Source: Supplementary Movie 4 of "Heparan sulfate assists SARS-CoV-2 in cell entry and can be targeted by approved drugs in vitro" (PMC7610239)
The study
The authors ask how SARS coronaviruses enter human cells, and screen approved drugs for compounds acting on uptake that depends on cell-surface heparan sulfate. Sunitinib, a receptor tyrosine kinase inhibitor used in cancer therapy, is one of the drugs they follow up.

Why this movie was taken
It is part of the live imaging of actin in drug-treated cells. A U2OS cell stably expresses Tractin-EGFP, a label for actin filaments, shown in greyscale. The preceding movie shows the same cell after 5 µM sunitinib for 60 min; this one is taken at a different confocal plane, where the stress fibers (thick actin bundles near the basal membrane) are located. Single panel, 60 frames, about 6 s apart; the printed clock runs from 0 to 354 s. Scale bar 2 µm.

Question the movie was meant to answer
What do actin filaments do over several minutes at this plane of a sunitinib-treated cell?

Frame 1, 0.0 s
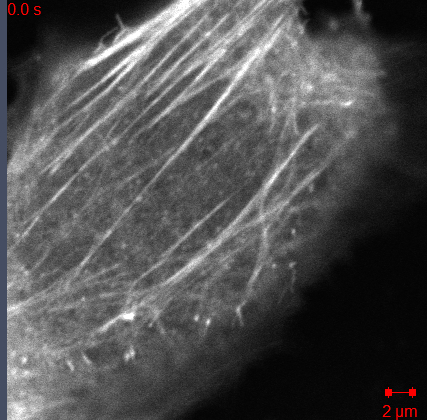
This U2OS cell still carries a well-built contractile actin skeleton after about an hour in sunitinib. Thick, nearly parallel stress fibers run along one axis, densest toward one flank, and a few cross a dimmer oval area that is probably the region beneath the nucleus. In adherent cells generally, stress fibers are actin filaments crosslinked by α-actinin and pulled by myosin II. Many are anchored at focal adhesions, so their straightness here suggests that they bear tension, although neither myosin nor adhesions are labelled. Tractin-EGFP binds along filaments; the haze between bundles is probably unbound reporter plus fine or out-of-plane actin.

Toward the opposite margin the order loosens: thinner bundles fork and cross, and short bright rods and dots lie near their ends. These could be adhesion-linked fiber tips, bases of small protrusions or compact actin aggregates. Fine projections extend from the cell edge, but no continuous bright lamellipodial rim is evident at this plane.

Heparan sulfate-dependent uptake requires actin to remodel near the membrane, and kinase signalling helps control that remodelling. The movie asks whether filaments turn over, move or collapse under the drug. One frame cannot show this, and without an untreated cell, none of these features can yet be attributed to sunitinib.

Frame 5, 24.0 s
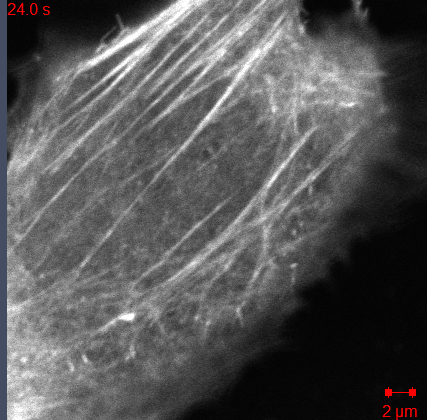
The load-bearing skeleton holds steady: over 24 s the long stress fibers keep their courses, forks and spacing, with no sliding, buckling or breakage. Contraction is therefore probably balanced by anchorage, although subunits could still exchange within bundles without any visible change in shape. The brightest rod and the short rods near the looser margin also stay in place, which fits adhesion-linked fiber tips or other tethered actin better than drifting aggregates.

The finer actin looks different at the end. Several bright dots beside these rods dim, fine filaments become clearer around the branching bundles, the dark gap between two rods partly fills in, and the cell edge looks more serrated. Local filament assembly and disassembly could do this within seconds. But most of it appears together between 18 and 24 s, while the texture beneath the probable nucleus also smooths, so a slight focal shift is at least as likely. Turnover is not yet shown.

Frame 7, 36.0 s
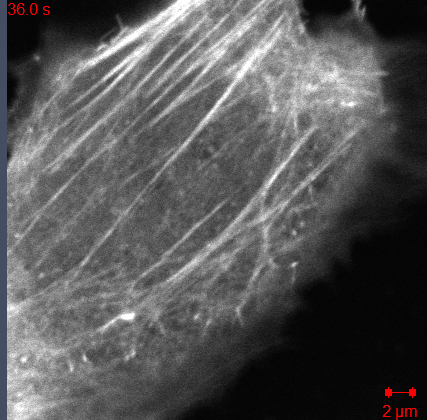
The stress fibers again keep their routes, forks and end positions, so the contractile skeleton remains mechanically settled through 36 s. The brightest rod also stays put, consistent with tethered actin.

The finer actin partly reverts: dots beside the branching bundles brighten again, the fine filaments around those bundles fade, the gap between the short rods darkens, and the serrated margin softens. Such a joint reversal strengthens the earlier suspicion that a small focal wobble, rather than filament turnover, caused most of the change by 24 s.

In the lobe beyond the fiber ends, the actin mesh looks about a tenth brighter while the area beneath the probable nucleus does not, a thin bundle reaching the margin stands out more, and a small rod keeps its length but looks thicker. Local assembly or bundling, perhaps by crosslinkers, could do this within seconds, but a tilt or shift in plane could also bring more cortical mesh into view. Persistence in later frames would favour real remodelling. So far the cell shows neither collapse nor directed actin flow.

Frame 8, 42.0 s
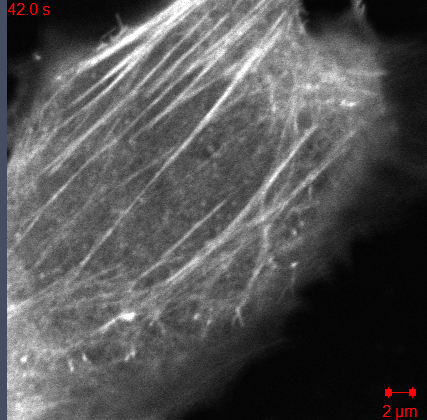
The lobe beyond the fiber ends does not keep the actin it seemed to gain by 36 s. Its mesh dims again, and the thin bundle reaching the margin fades along its length instead of shortening from one end. That reversal weakens the case for local assembly or bundling there, and a wobble in focal plane now explains most of it better. Fine filaments near the opposite fiber ends also sharpen slightly as the lobe dims, which a small tilt or shift of the plane could produce.

The short rod in the lobe stays in place but now looks slightly kinked. It may be a compact bundle flexing or exchanging filaments, but one frame cannot separate that from focus. A small round actin-poor spot beside a fiber tip also persists, perhaps where a vesicle or other organelle excludes the mesh.

The stress fibers hold their courses and end positions, so the anchored skeleton remains stable, with no net loss or flow of actin yet demonstrated.

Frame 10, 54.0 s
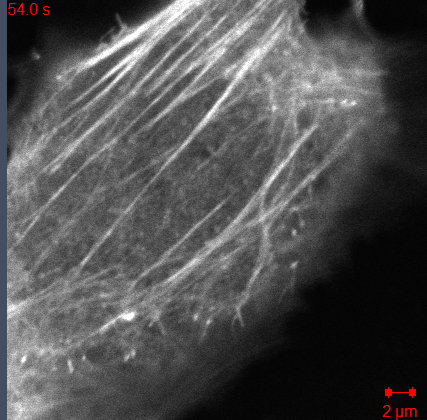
The anchored stress fibers still hold their courses and ends, but a few small actin structures now change in ways that differ between neighbours. At the looser margin, the short rod bordering an actin-poor pocket shrinks stepwise to a dot by 54 s, while the rod beside it keeps its length and stays sharp. Loss of focus should affect such close neighbours similarly, so local disassembly is plausible, although a rod tilting out of the plane could look the same. The pocket itself also looks darker and better outlined, probably a spot where an organelle or vesicle excludes the mesh.

In the lobe, the kinked rod resolves into separate beads in line with a thin bundle that stands out more clearly. Filaments within it may be redistributing along that bundle.

A faint fiber beneath the probable nucleus emerges along its whole length as haze near the lower margin falls. That pairing fits a slight focal shift better than new fiber assembly.

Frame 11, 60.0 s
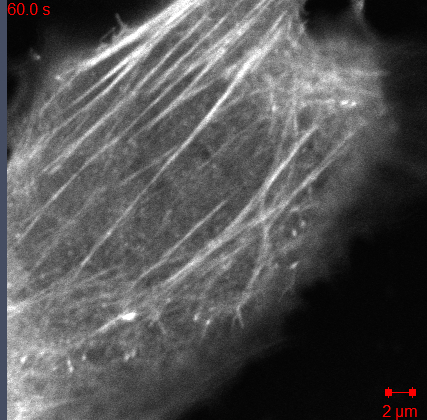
The contractile skeleton stays in place: through 60 s the anchored stress fibers keep their courses and ends, and the brightest rod remains tethered, with no sliding that would signal lost anchorage.

The small actin structures at the looser margin change only slightly. The dot left where one rod shrank persists beside the actin-poor pocket, so any disassembly there has paused rather than run to completion. Its neighbour, sharp at 54 s, now looks pinched into an upper spot and a thicker lower part. Uneven filament loss or a slight bend could do this, but at this size one frame is close to the flicker. The paired dots across the pocket dim without moving, and the pocket keeps its position, as expected if an organelle is holding the mesh apart.

The faint fiber beneath the probable nucleus weakens again while another faint strand nearby sharpens, so small focal changes still explain these better than assembly.

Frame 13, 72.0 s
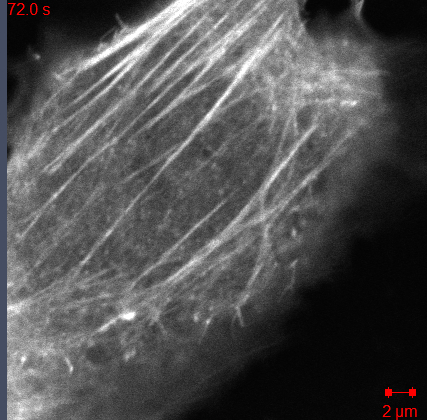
The rod-derived dot beside the actin-poor pocket now finishes disappearing, so the pause suggested at 60 s was brief at most. It is still present, though fainter, at 66 s and gone at 72 s. Its neighbour does the opposite: the pinched rod becomes a continuous, slightly longer and curved strand, with its lower end nearly fixed. Filaments depolymerizing or being severed in one structure while the other extends or bends would fit this contrast.

However, fine bundles near the brightest rod sharpen while haze toward the margin falls, so the focal plane has probably shifted again. A tilted rod could then look longer as the dot drops out of view, and turnover remains likely but unproven. In the lobe, the separate beads merge into a short bar along their bundle, perhaps by filament redistribution, though blur could also join them.

The pocket keeps its place and looks rounder, and the stress fibers hold their courses, so remodelling, if real, stays local to the small peripheral actin.

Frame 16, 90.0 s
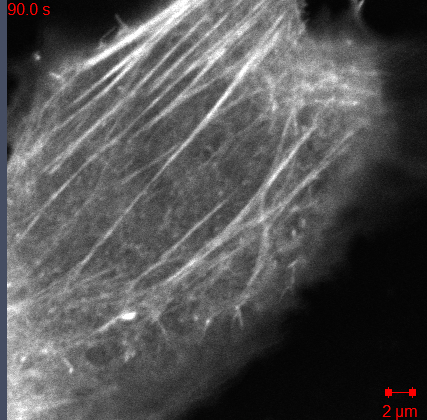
Several small actin structures lose filaments or leave the focal plane, while the anchored contractile skeleton stays fixed. In the lobe, the bar formed from the merging beads thins by 84 s and weakens further by 90 s, yet its bundle remains as a longer, more even line. Dispersal of a compact cluster along the bundle would fit, but the margin-reaching bundle nearby also fades, so defocus contributes.

At the looser margin, the curved strand is shorter and straighter by 90 s, its upper part dim and its lower tip still in place. This corrects the suggestion of growth at 72 s: the extra length did not last, and bending or tilting about a tethered tip explains it better. Near the branching fiber ends, one of two neighbouring dots fades while the other stays bright, another hint of independent local turnover.

The actin-poor pocket and brightest rod persist, showing no net flow or collapse.

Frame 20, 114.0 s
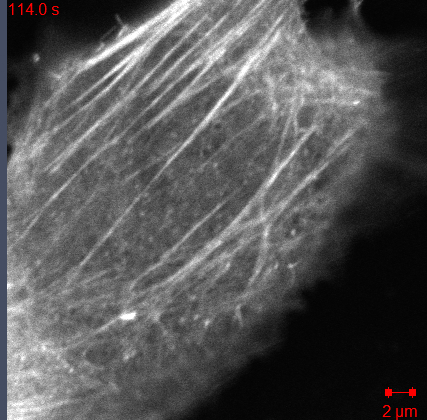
The cell holds its anchored stress fibers on their courses while one thin bundle in the lobe concentrates actin at its outer end. At 90 s the signal along this bundle is spread over several beads. The tip then sharpens to a compact spot by 102 s and is brightest at 114 s. It also continues a slow outward creep, about 0.1 µm in this interval and roughly 0.45 µm since 0 s, while neighbouring fibers barely shift. That pace, near 0.2 µm/min, resembles the slow elongation of adhesion-attached dorsal stress fibers reported in U2OS cells [PMC4714978]. Assembly at an adhesion is therefore a reasonable guess, although adhesions are unlabelled and a tip tilting into focus could explain some of the sharpening.

Nearby, the round actin-poor spot beside the fiber tip looks taller and better bordered, with a strand running along its side and under it to the fiber. An organelle pressing against a rearranging mesh is a plausible cause; the frames do not show uptake.

At the looser margin, the strand beside the larger pocket breaks into dots by 108 s and leaves only a faint remnant by 114 s, suggesting severing or depolymerization. But forked fiber ends nearby also soften in that last step, so defocus probably contributes.

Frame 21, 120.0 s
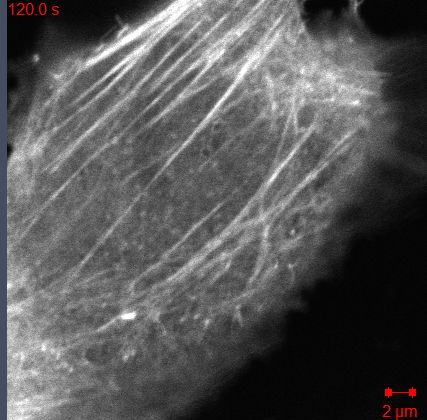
The cell keeps its stress fibers anchored and its thin lobe bundle in line, while actin along that bundle becomes less concentrated at one point. The outer tip looks broader and slightly less intense than at 114 s, and a bead farther inward becomes clearer. Filaments may be redistributing along the bundle, though one step is close to flicker, and any further outward creep in these 6 s is too small to resolve.

The mesh around the bundle turns more punctate, the strand flanking the round actin-poor spot sharpens, and the neighbouring stress fiber resolves into two strands toward its outer end. Fine filaments at the branching ends near the looser margin sharpen as well. Local assembly could alter one of these structures, but so many changing together in 6 s favours a small focal shift, and supports defocus as the cause of the softening at 114 s.

The round spot keeps its size and place, consistent with a stationary organelle excluding the mesh. No collapse or network-wide flow appears.

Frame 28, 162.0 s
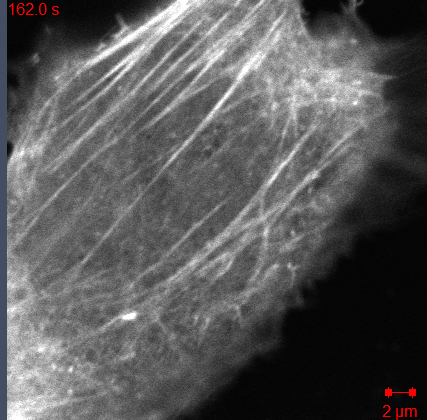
The cell's small peripheral actin network rearranges while its contractile skeleton stays anchored: the long stress fibers keep their courses and the brightest rod shifts by less than 0.1 µm. At the looser margin the larger pocket shrinks abruptly by about 132 s, from roughly 2 µm² to a round spot of about 0.7 µm² that stays in place through 162 s. Mesh has apparently spread over most of the gap while something, perhaps an organelle, keeps the remainder clear. The round actin-poor spot in the lobe behaves in a related way. The strand linking its base to the fiber tip fades by 144 s and its outline weakens through 156 s, yet its centre is still about a quarter darker than its surroundings at 162 s. Its border loosens more than the spot itself fills.

Along the lobe bundle, actin gathers into an inner bar by 144 s, then spreads out again while the outer tip shrinks, which fits exchange or redistribution along the bundle.

Beside the outermost stress fiber, a dark gap becomes clearer and the fiber beside it gains a bright thickening by 162 s, perhaps local bundling. Broad changes in haze and sharper edge spikes suggest slow focal drift too, so turnover is still unproven.

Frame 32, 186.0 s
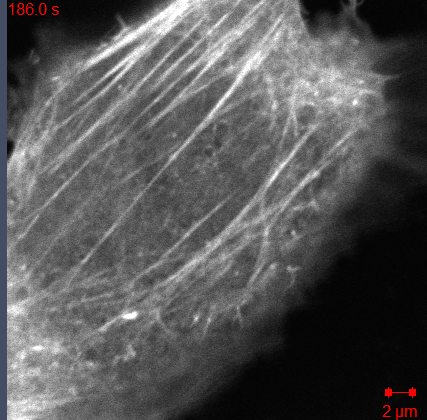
The cell reshapes a small actin cluster between the brightest rod and the margin while its anchored skeleton holds. This cluster goes from a faint patch at 162 s to a slanted bar at 168 s, lengthens into a beaded chain by 174 s, and is kinked and more compact by 186 s. The chain reaches toward the small round pocket left when the larger gap shrank. Assembly combined with bending or bundling would fit better than defocus alone, since focus rarely redraws a shape so progressively. The brightest rod stays put over this interval as its attached thin bundle sharpens, and two dots farther into the cell fade while a neighbouring patch persists, perhaps local filament loss.

In the lobe, the round actin-poor spot regains a sharp border in the same place: a bright upper edge by 174 s and a clear rim by 186 s. Its steady position through the weakening and recovery of this border supports a lasting obstacle, perhaps an organelle, with the surrounding mesh or the focal plane changing around it. Edge spikes soften as short rods nearby sharpen, so focus is still shifting. Neither general flow nor collapse appears.

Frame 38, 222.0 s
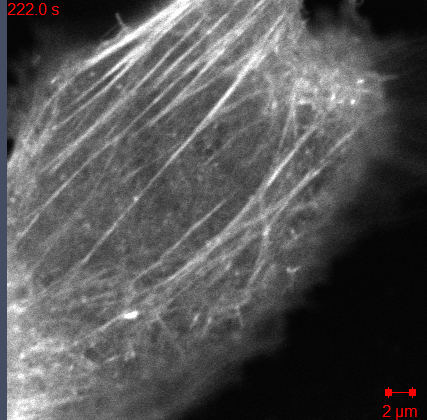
Near the brightest rod, the cell detaches part of the kinked actin cluster and moves it inward. By 192 to 198 s a compact bar has separated from the cluster, and by 222 s it has slid about 0.35 µm toward the small round pocket. The rest of the cluster and the pocket stay where they are, so drift or a focal shift cannot easily explain the movement. Myosin pulling, treadmilling within the bar or attachment to a moving structure could, but none is labelled.

In the lobe, compact actin foci build up while the stress fibers keep their courses. Beside the one bright dot present at 186 s, a faint patch nearer the margin sharpens into a second dot by 192 s. A third strengthens from about 204 to 210 s, at nearly the same site as the inner bar seen at 144 s, and a fainter one joins between by 222 s. The first dot creeps inward by about 0.2 µm while the others hold. The staggered onset favours local nucleation or bundling at persistent sites over a single focal shift; endocytic patches or small adhesions are possible.

The round actin-poor spot keeps its place as its rim thickens into a bright cap by 204 s, perhaps mesh condensing against an organelle. Uptake is not shown. A small dot also appears on the long central fiber by 204 s and stays put. Fine strands beneath the probable nucleus sharpen at 222 s, so focus still contributes.

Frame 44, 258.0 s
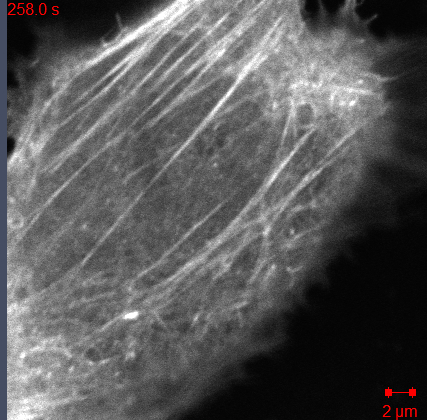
The cell assembles or gathers a thin actin bundle across the lobe while its stress fibers hold their courses. At 222 s only a faint segment lies near the margin. It strengthens from 228 s, and by 246 to 252 s a nearly continuous line runs inward toward the mesh above the round actin-poor spot; at 258 s the inner half already looks beaded. The stepwise gain favours bundling or a row of foci filling in over a single focal jump, and no filament polarity is visible. The row of foci beside it stays in place, so the bundle does not drag them, though the dot nearer the margin fades by 258 s.

Near the brightest rod, the detached bar keeps sliding, about 0.5 µm further by 258 s, close to 0.8 µm/min, and reaches the lower border of the small round pocket. It keeps its compact, slanted form while the cluster it left stays fixed, so this is local transport or treadmilling, not movement of the whole network.

The lobe spot's bright cap thins by 240 s, leaving a more even rim, so that condensation was transient. The dot on the long central fiber also disappears. At the looser margin, comb-like rods blur into slanted bars as edge spikes sharpen, so focus has shifted again by 258 s. A looped actin outline is now distinct in the region beyond the brightest rod; its cause is unclear.

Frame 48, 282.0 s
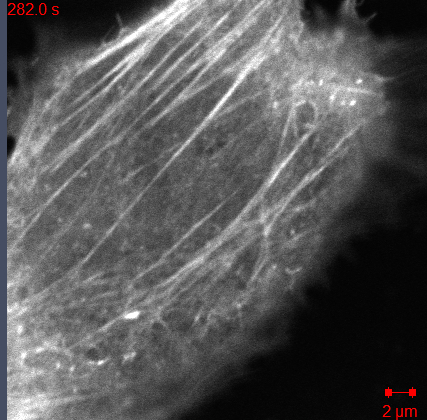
The cell concentrates its lobe actin into discrete foci as the thin bundle running across them loses continuity. By 276 to 282 s the bundle's inner half, already beaded at 258 s, resolves into separate dots in a dimmer mesh, leaving a line mainly toward the margin. The bundle's inward reach was therefore brief. The dot nearer the margin regains its brightness in the same place, so its scaffold or attachment probably persisted. Local reassembly could do this, but sharper focus would also brighten it.

The round actin-poor spot stays in place as its uneven border becomes a thin, almost closed rim meeting the fiber tip. A stationary organelle surrounded by cortical actin fits, though no uptake is shown.

Near the brightest rod, the sliding bar settles against the small dark pocket. It moves about another 0.3 µm, brightens to a peak near 276 s and now lies along the pocket's lower side as an arc, so much of that arc is actin that arrived from the cluster, with bundling or assembly perhaps adding to it. The cluster itself condenses into a short slanted bar without moving. Comb-like rods at the looser margin sharpen too, so focus contributes to the brightening. Stress fibers hold their courses, and nothing collapses.

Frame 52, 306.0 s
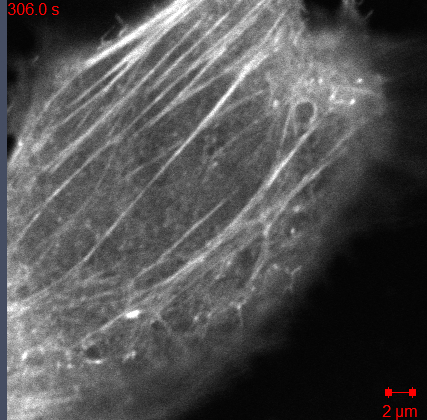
The cell rearranges actin around its lobe foci while the anchored stress fibers hold their courses. The middle focus fades from 288 s and is nearly gone by 300 s, while its two neighbours stay in place. At 306 s, thin strands link these two to each other and to the bundle above as that bundle dims. Filament loss at one focus, with bundling between the others, would fit, but the linkage rests on one frame.

The round actin-poor spot also stays put. The short bar across its base fades by about 294 s, and the rim becomes smoother and runs into the fiber tip, as if cortical actin were rearranging around a stationary organelle. Uptake is still not shown.

Near the brightest rod, the actin bar that slid to the dark pocket slows, moving only about 0.2 µm in this interval, and stays bright as an arc along the pocket's lower side. At the looser margin, short rods give way to dots and fine strands bordering small actin-poor gaps, and the looped outline breaks into dots. Fine strands beneath the probable nucleus sharpen as the outer fiber's tip dims, so a focal shift probably contributes to this net-like look. There is no collapse or network-wide flow.

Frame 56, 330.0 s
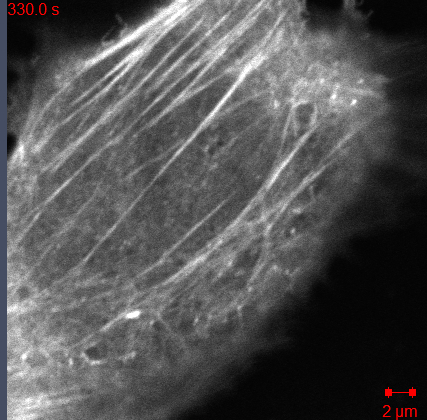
The cell redraws actin around one small pocket near the brightest rod while its stress fibers stay anchored. At 306 s a bright arc lies only under this pocket. By 318 s the arc also climbs the side facing away from the rod, where it remains through 330 s as the pocket widens. The rod's thin bundle meanwhile loses its hooked end over the pocket and runs straighter past it. Cortical actin bundling or reassembling around a vesicle would fit, with the bundle perhaps released or retensioned; no membrane or cargo marker shows whether uptake is involved.

In the lobe, the strands linking the two foci are still visible at 312 s, then fade by 324 s, leaving both foci in place. The linkage was therefore real but short-lived, consistent with transient bundling between tethered sites. The round spot's smooth rim becomes squarer and less even, so its closure was also temporary. Net-like strands at the looser margin soften too, so a focal shift probably contributes.

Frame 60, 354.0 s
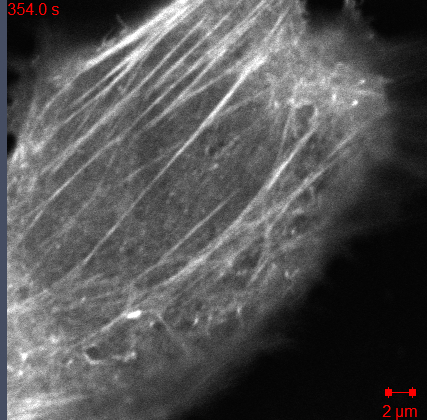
The cell ends the movie with its stress fibers still anchored while fine actin keeps being redrawn around small pockets. Near the brightest rod, the arc under the dark pocket and the parent cluster beyond it join into one curved, beaded line by 348 s, and the line persists at 354 s. Filaments bridging the gap or being bundled across it would fit, though focus also shifts, since the comb-like rods at the looser margin sharpen. The brightest rod itself has not been fully fixed: since about 90 s it has crept roughly 0.4 µm along its own axis, near 0.1 µm/min, perhaps as its attachment slips or one end assembles.

In the lobe, the round actin-poor spot stays put. Its outer rim thickens and bulges inward by 348 s, then thins again at 354 s, so cortical actin around it remains labile. No uptake is visible. The two foci keep their positions, although the inner one dims in the last frame.

Over about six minutes, then, this plane shows a stable contractile skeleton and local changes in fine actin, many of them reversible, plus one bar that travelled steadily to the pocket. Nothing collapses, and the network as a whole does not flow. Stable stress fibers are not special to the drug, since untreated cells in the companion movies keep theirs too.

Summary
This U2OS cell combines a long-lived contractile skeleton with finer actin that is continually redrawn. Most stress fibers keep their straight, nearly parallel courses from 0 to 354 s, as expected of crosslinked, tensioned bundles; in U2OS cells, ventral stress fibers are anchored at adhesions and maintained by tension [PMC4714978]. Myosin and adhesions are unlabelled here. Stability is not complete. The forked side branch, continuous at 0 s, has a weak lower end by 120 s and is thinner and split at 354 s. The brightest rod is still until about 90 s, then creeps roughly 0.4 µm along its axis by 354 s. The outer tip of a thin lobe bundle advances about 0.45 µm from 0 to 120 s.

Small peripheral structures change within tens of seconds. A rod at the looser margin shrinks to a dot and vanishes (0–72 s), lobe foci sharpen one after another (192–222 s), and a larger actin-poor pocket shrinks to a small round one (by about 132 s). An actin bar leaves a cluster near the brightest rod at about 198 s, slides 1.4 µm at about 0.8 µm/min, and by 300 s lies along that pocket as an arc. Assembly, severing, bundling and transport probably all contribute, but repeated focal shifts alter many fine structures together.

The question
The movie answers this partly. At the stress-fiber plane after sunitinib, thick bundles mostly persist while thin bundles, rods and foci appear, fade, move and rearrange locally. The clearest fine-actin event is the sliding bar, because it moves steadily over many frames while its parent cluster and the pocket hold still. I see no general collapse or network-wide flow. In many other places the movie cannot separate filament turnover from bending or focal movement.

It cannot say what sunitinib changed, as this cell has no pre-drug movie. Other, untreated cells in the companion movies also keep their stress fibers: the bundle pattern correlates with itself after 4 min at 0.86 here, and at 0.88 and 0.78 in two untreated cells. At the other plane of this cell it falls to 0.66, with many short, bright, changing rods. Focal plane and cell differ between these movies, so this is a guide, not a test. F-tractin can itself bundle actin at high expression [PMC11809415]. No viral uptake is shown.

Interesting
1. One actin bar travels to a pocket and becomes part of its border, which then extends around the pocket (306–354 s). Myosin pulling, treadmilling or attachment to a moving organelle could drive it. Confidence is high for the movement and low for the cause. Myosin imaging, speckle or photobleaching marks on the bar, and a myosin inhibitor would test this.

2. Actin borders small pockets. The lobe pocket, present from 0 s, stays while its rim thins and thickens; the pocket near the rod shrinks but never closes. These may be stalled vesicles or macropinosomes, or simply gaps in the mesh. Confidence is high for the pockets and low for their identity. Imaging membrane, fluid-phase dextran and endosomal markers in z-stacks would test this.

3. Lobe foci dim and recover at nearly constant sites, shifting by 0.2 to 0.3 µm at most, perhaps at endocytic sites or small adhesions. Confidence is moderate. Co-imaging clathrin, Arp2/3 and paxillin would distinguish these.

4. The forked branch weakens and the rod creeps while neighbouring fibers hold, possibly through local adhesion loosening or tension change. Confidence is high for the creep and low for the cause. Paxillin imaging and laser cutting, with vehicle controls, would test this.

